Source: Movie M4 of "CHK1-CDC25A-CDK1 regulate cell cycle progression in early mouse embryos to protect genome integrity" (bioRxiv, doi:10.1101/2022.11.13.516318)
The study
The authors remove or add cell-cycle regulators in mouse embryos, film them for days on a light-sheet microscope, and test what controls the early embryonic divisions. One regulator is CDC25A, a phosphatase that removes inhibitory phosphates from CDK kinases.

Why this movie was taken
It compares three embryos, one per row. Top: Cdc25a mKO (maternal Cdc25a deleted in the oocyte with Zp3-Cre; wild-type father) expressing CDC25A-EGFP. Middle: Cdc25a mKO expressing EGFP alone. Bottom: Cdc25a WT control expressing EGFP alone. The proteins come from microinjected cRNA. Left column, cyan: CDC25A-EGFP or EGFP. Middle column, magenta: H2B-mCherry, marking chromosomes. Right column: transmitted light. Images every 10 min, 3 µm optical sections. Printed clocks (hours after hCG, the hormone injection given before mating) run from 30:00 to 73:40 in the top row and 30:40 to 74:20 in the other two, so rows are offset by 40 min. The scale bar is unlabelled; it is 20 µm in the matching figure.

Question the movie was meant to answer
How do the timing of divisions and the EGFP signal compare among the three embryos?

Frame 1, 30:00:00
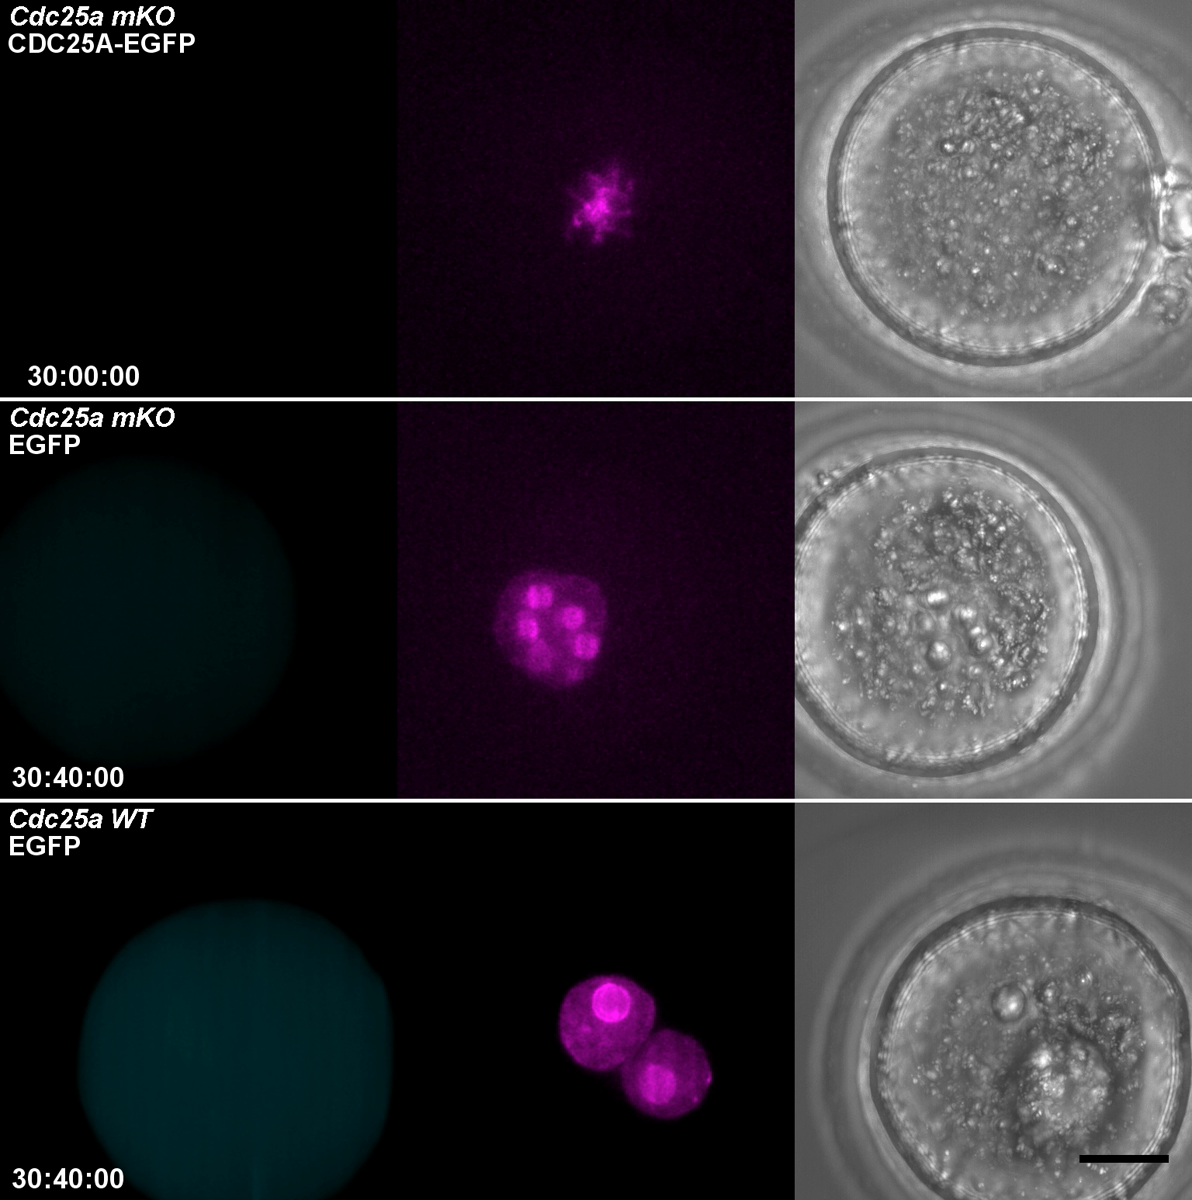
Each row is a one-cell mouse embryo. Maternal and paternal genomes sit in separate pronuclei until the first mitosis, when chromosomes condense; in rodent zygotes two spindles first form, one around each parental genome, and then align side by side (PMC8563290). Entry into M phase requires CDK1-cyclin B, which Wee1/Myt1 kinases hold inactive by phosphorylation until CDC25 phosphatases remove those phosphates. The early embryo relies heavily on oocyte-supplied protein and RNA, so deleting Cdc25a in the oocyte tests whether the maternal supply sets division timing. The wild-type paternal allele could contribute once the embryonic genome is transcribed. CDC25A-EGFP tests rescue, and EGFP alone controls for injection.

The embryos are already out of step. The CDC25A-EGFP mKO zygote is in M phase, probably prometaphase of the first mitosis, its H2B-mCherry gathered into one cluster of condensed chromosomes with projecting arms. The EGFP-only mKO is still in interphase, with one round pronucleus visible containing several bright nucleolar-precursor-like bodies; the other may overlap it or lie outside this plane. The WT zygote has two adjoining intact pronuclei, so it too has not entered mitosis, although its clock reads 40 min later.

EGFP alone fills the cytoplasm, more strongly in WT than in mKO. CDC25A-EGFP is not detectable, probably because it disperses through the cytoplasm in M phase: in other zygotes of this study it fills the pronuclei and fades to a faint haze once the chromosomes condense. Scarcity or degradation could add to this. One embryo per condition cannot yet attribute the early mitosis to CDC25A.

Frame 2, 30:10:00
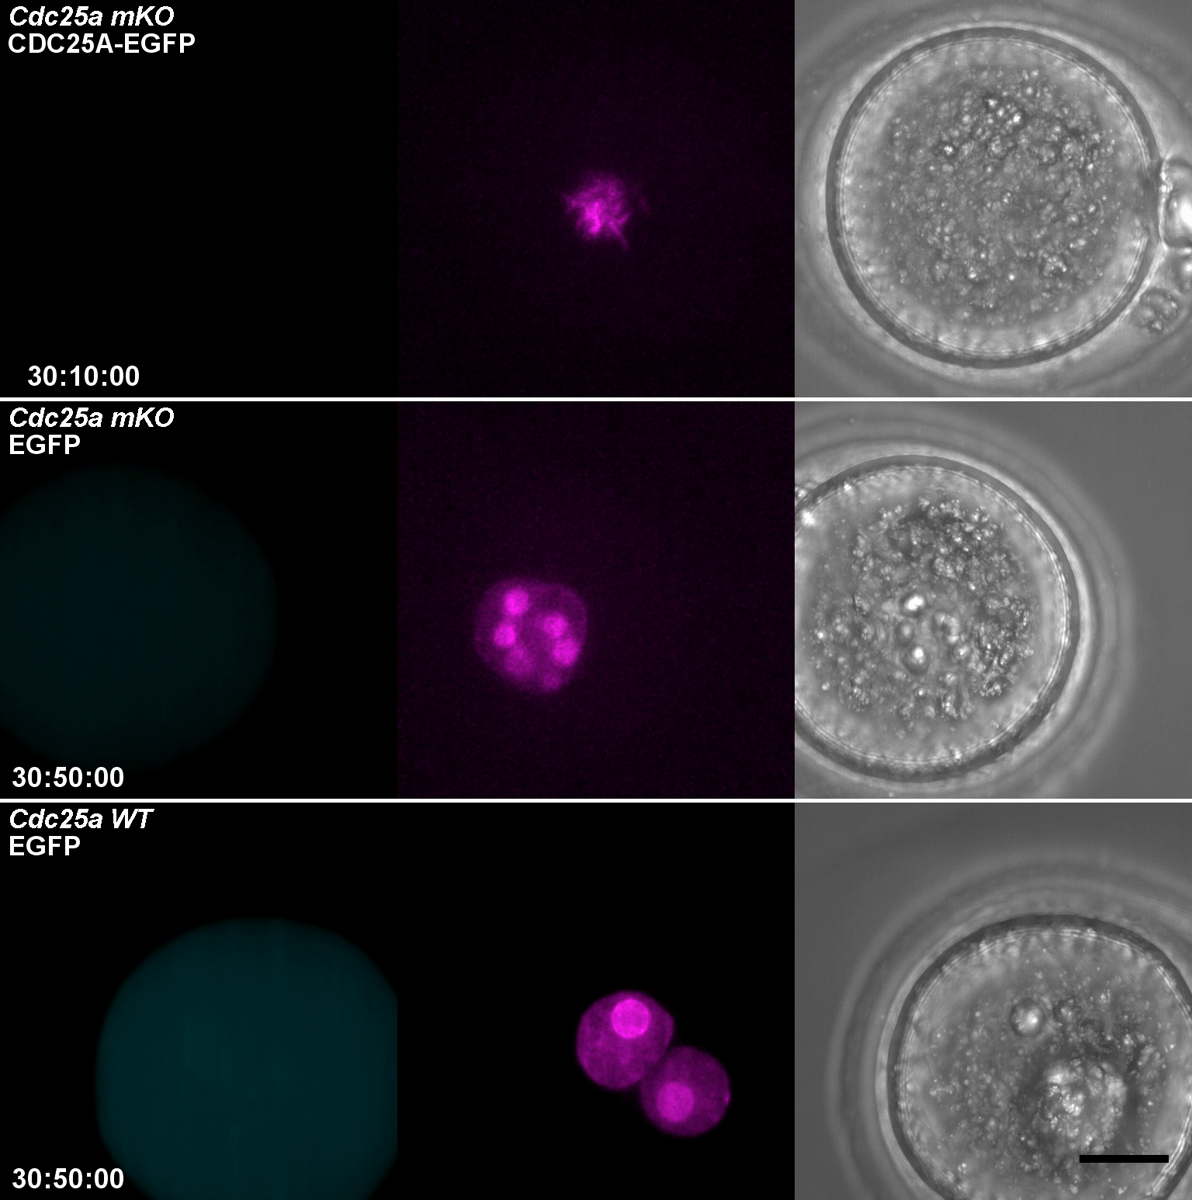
The CDC25A-EGFP mKO zygote is still in M phase. Its condensed chromosomes have shifted within the cluster, which is perhaps slightly more compact, but arms still project on several sides and no metaphase plate or separating sets are visible. This fits prometaphase, when spindle microtubules are probably still capturing and moving chromosomes. The spindle assembly checkpoint normally holds off anaphase until kinetochores are attached. A plate seen face-on could also look like a rounded cluster, so alignment cannot be ruled out.

The other two zygotes remain in interphase. The EGFP-only mKO keeps a rounded pronucleus with its nucleolar-precursor-like bodies, and the WT keeps two adjoining pronuclei, with no chromosome condensation in either. Both embryos moved as a whole, pronuclei included, so this is not pronuclear migration. EGFP remains diffuse at similar levels, and CDC25A-EGFP is still undetectable, so the mitotic lead cannot yet be tied to visible fusion protein.

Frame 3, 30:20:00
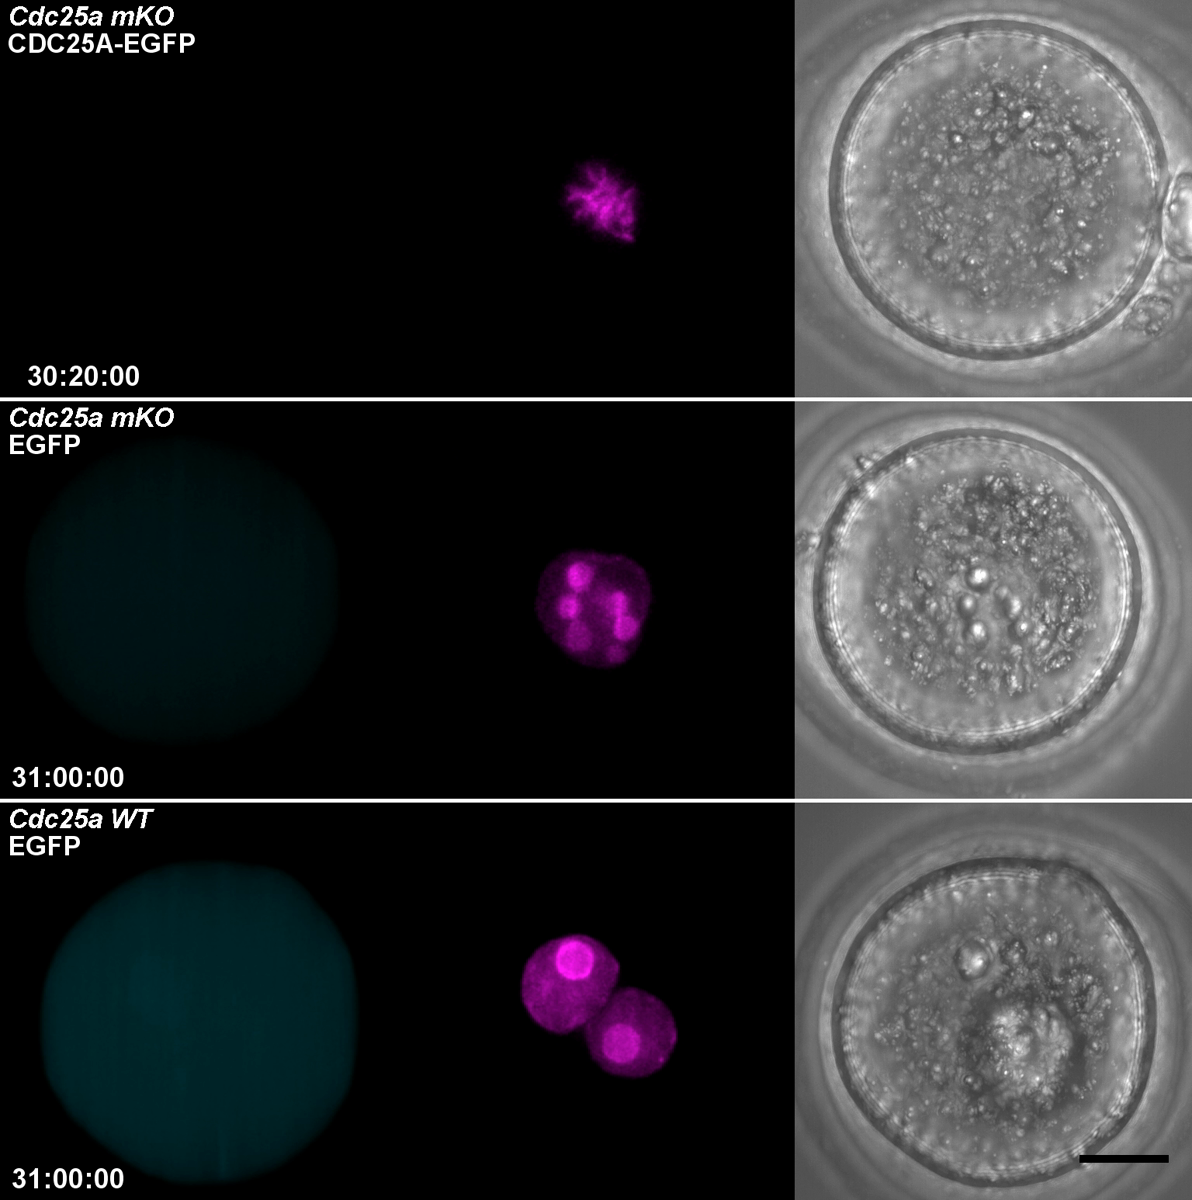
The CDC25A-EGFP mKO zygote stays in M phase, now for at least 20 minutes. Its condensed chromosomes have rearranged within the cluster and project as rod-like arms around much of its edge, with no separating sets, so it has not visibly entered anaphase. This continues to fit prometaphase. A long wait is not in itself a sign of arrest: the first mitosis in mouse zygotes is known to be slow, while a spindle assembles without sperm-derived centrioles.

The two EGFP-only zygotes remain in interphase. In the mKO, the H2B-bright bodies line up with refractile spheres in transmitted light, strengthening their identification as nucleolar precursor bodies. Their persistence argues against mitotic entry, since these bodies normally disassemble then. The pronucleus looks slightly less round, but whole-embryo movement or a changed focal plane could explain that. The WT keeps two adjoining pronuclei, each with one large body. CDC25A-EGFP remains undetectable and EGFP is unchanged.

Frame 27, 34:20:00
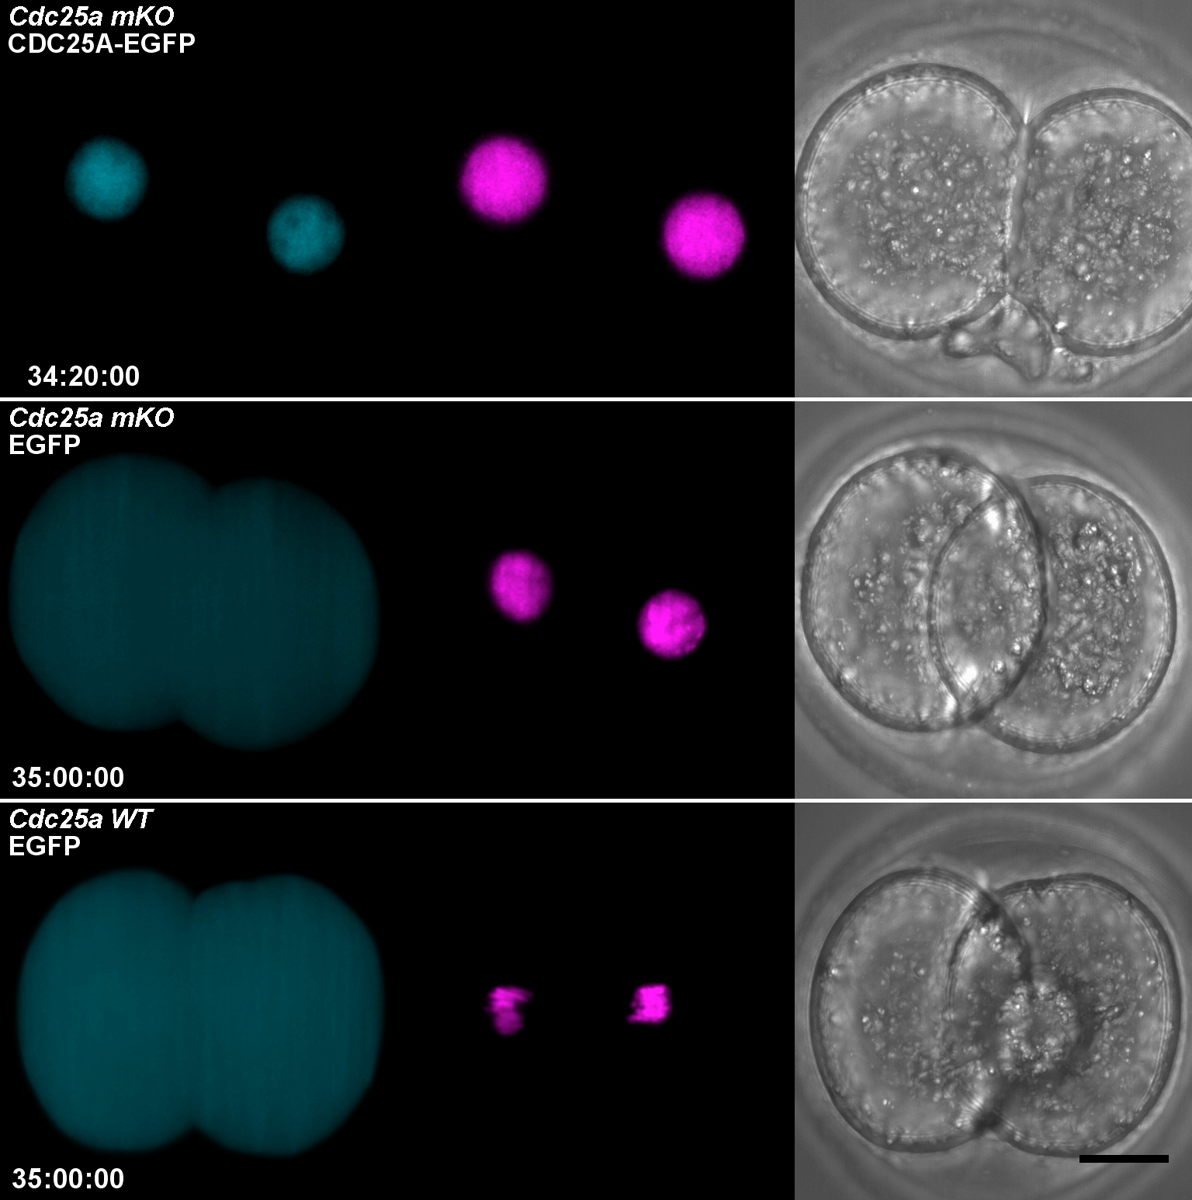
All three zygotes completed the first mitosis, so this cleavage does not need maternal CDC25A. Separated daughter chromosome sets first appear at 31:20 in the CDC25A-EGFP mKO, 33:50 in the EGFP-only mKO and 34:50 in WT. The EGFP-only mKO also enters M phase first of the two controls, its chromosomes gathered into a cluster by 32:30 against 33:30 in WT; both then take about 80 minutes to reach anaphase. The unrescued mKO thus shows no delay relative to this WT embryo; other CDC25 family members, such as CDC25B, probably suffice. In WT, two chromosome groups, presumably parental, joined into one before separating; its compact sets are now in late anaphase or telophase.

CDC25A-EGFP appears only after mitotic exit, from about 32:20, concentrating in the reforming nuclei, peaking near 33:00 and then fading to about half by 34:20 while staying nuclear. H2B-mCherry becomes bright and even as these nuclei swell and decondense, so the fade is not general signal loss. Dilution by nuclear growth may contribute, but degradation is likely: in other cells, SCF-βTrCP destroys CDC25A in interphase. Untagged EGFP stays diffuse and roughly doubles or more as cRNA is translated, so the nuclear accumulation and fall belong to CDC25A.

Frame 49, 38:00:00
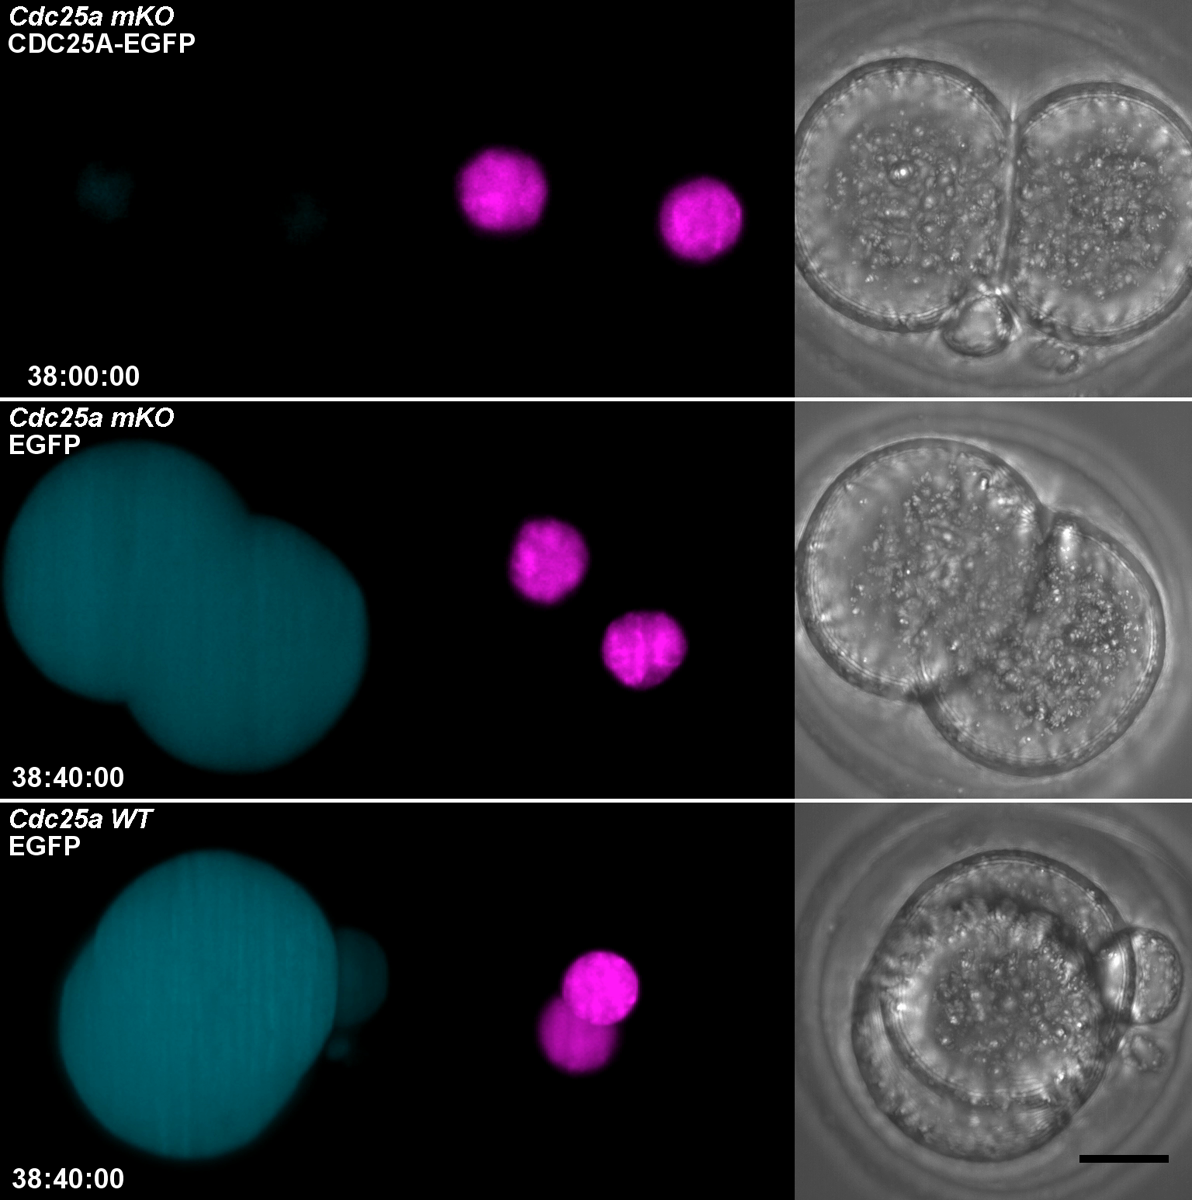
All three embryos are now in interphase of the two-cell stage, and none shows chromosome condensation or a second mitosis. In WT, the compact anaphase/telophase sets had reformed round nuclei by 35:40, and these then swelled as chromatin decondensed; the EGFP-only mKO nuclei also enlarged. The WT nuclei now overlap because the embryo turned, bringing a probable polar body into profile.

CDC25A-EGFP keeps falling steadily and by 38:00 is barely detectable, leaving faint nuclear patches. The nuclei of that embryo hardly change size and keep strong H2B-mCherry, so dilution by growth cannot explain this later loss. Untagged EGFP continues to rise in the other embryos, indicating that EGFP cRNA is still translated there. Probably CDC25A-EGFP is being degraded faster than it is made, although faster decay of its own cRNA could contribute. Low CDC25A would help keep CDK1 inhibited through replication and the long G2 known for two-cell mouse embryos.

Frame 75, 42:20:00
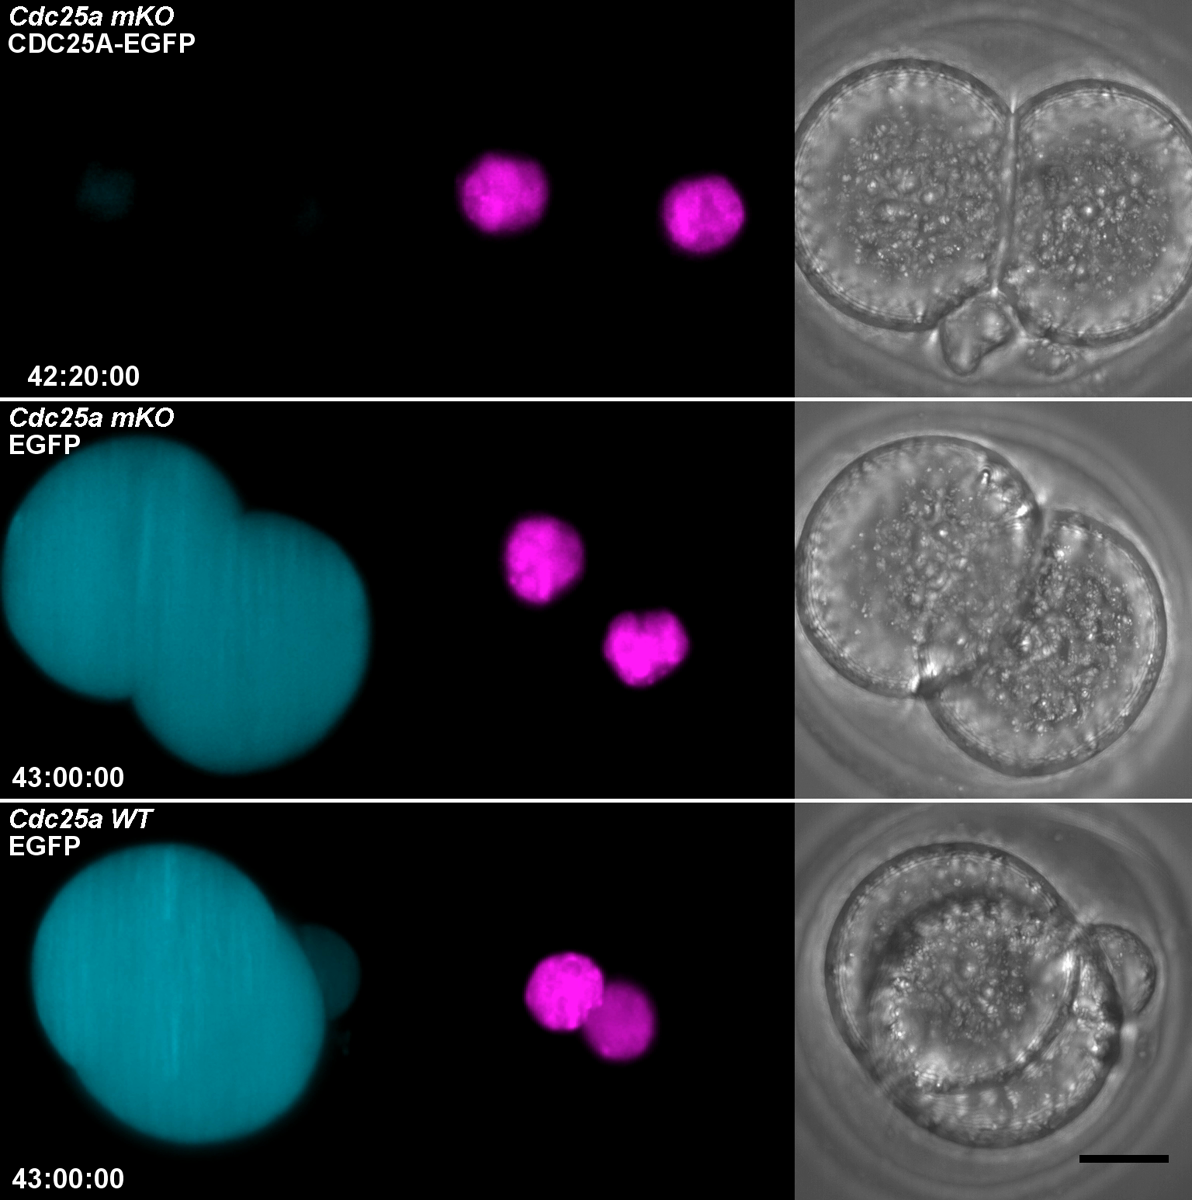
All three embryos remain in interphase of the two-cell stage: every blastomere keeps a single, similarly sized nucleus, with no mitotic chromosomes. Chromatin looks somewhat patchier and some nuclear outlines less smooth, especially in the mKO embryos. This probably reflects chromatin reorganising around nucleoli rather than prophase. H2B-mCherry cannot separate S from G2, but in other work two-cell mouse embryos finish replication within hours and then spend a long G2 in which major genome activation occurs, the point from which paternal *Cdc25a* could contribute.

CDC25A-EGFP reaches a minimum near 38:20, then recovers faintly in both nuclei until about 40:30 and fades again, leaving a trace in one blastomere and almost none in the other. H2B-mCherry stays steady in those nuclei, and a small detection step at 40:10, shared by the EGFP embryos, explains only part of the rise. The fusion's cRNA was therefore probably still being translated, with synthesis briefly outpacing destruction, perhaps because degradation eased as replication ended, before loss won again. Untagged EGFP keeps rising in both other embryos. With all three still waiting, no difference in second-division timing has yet appeared.

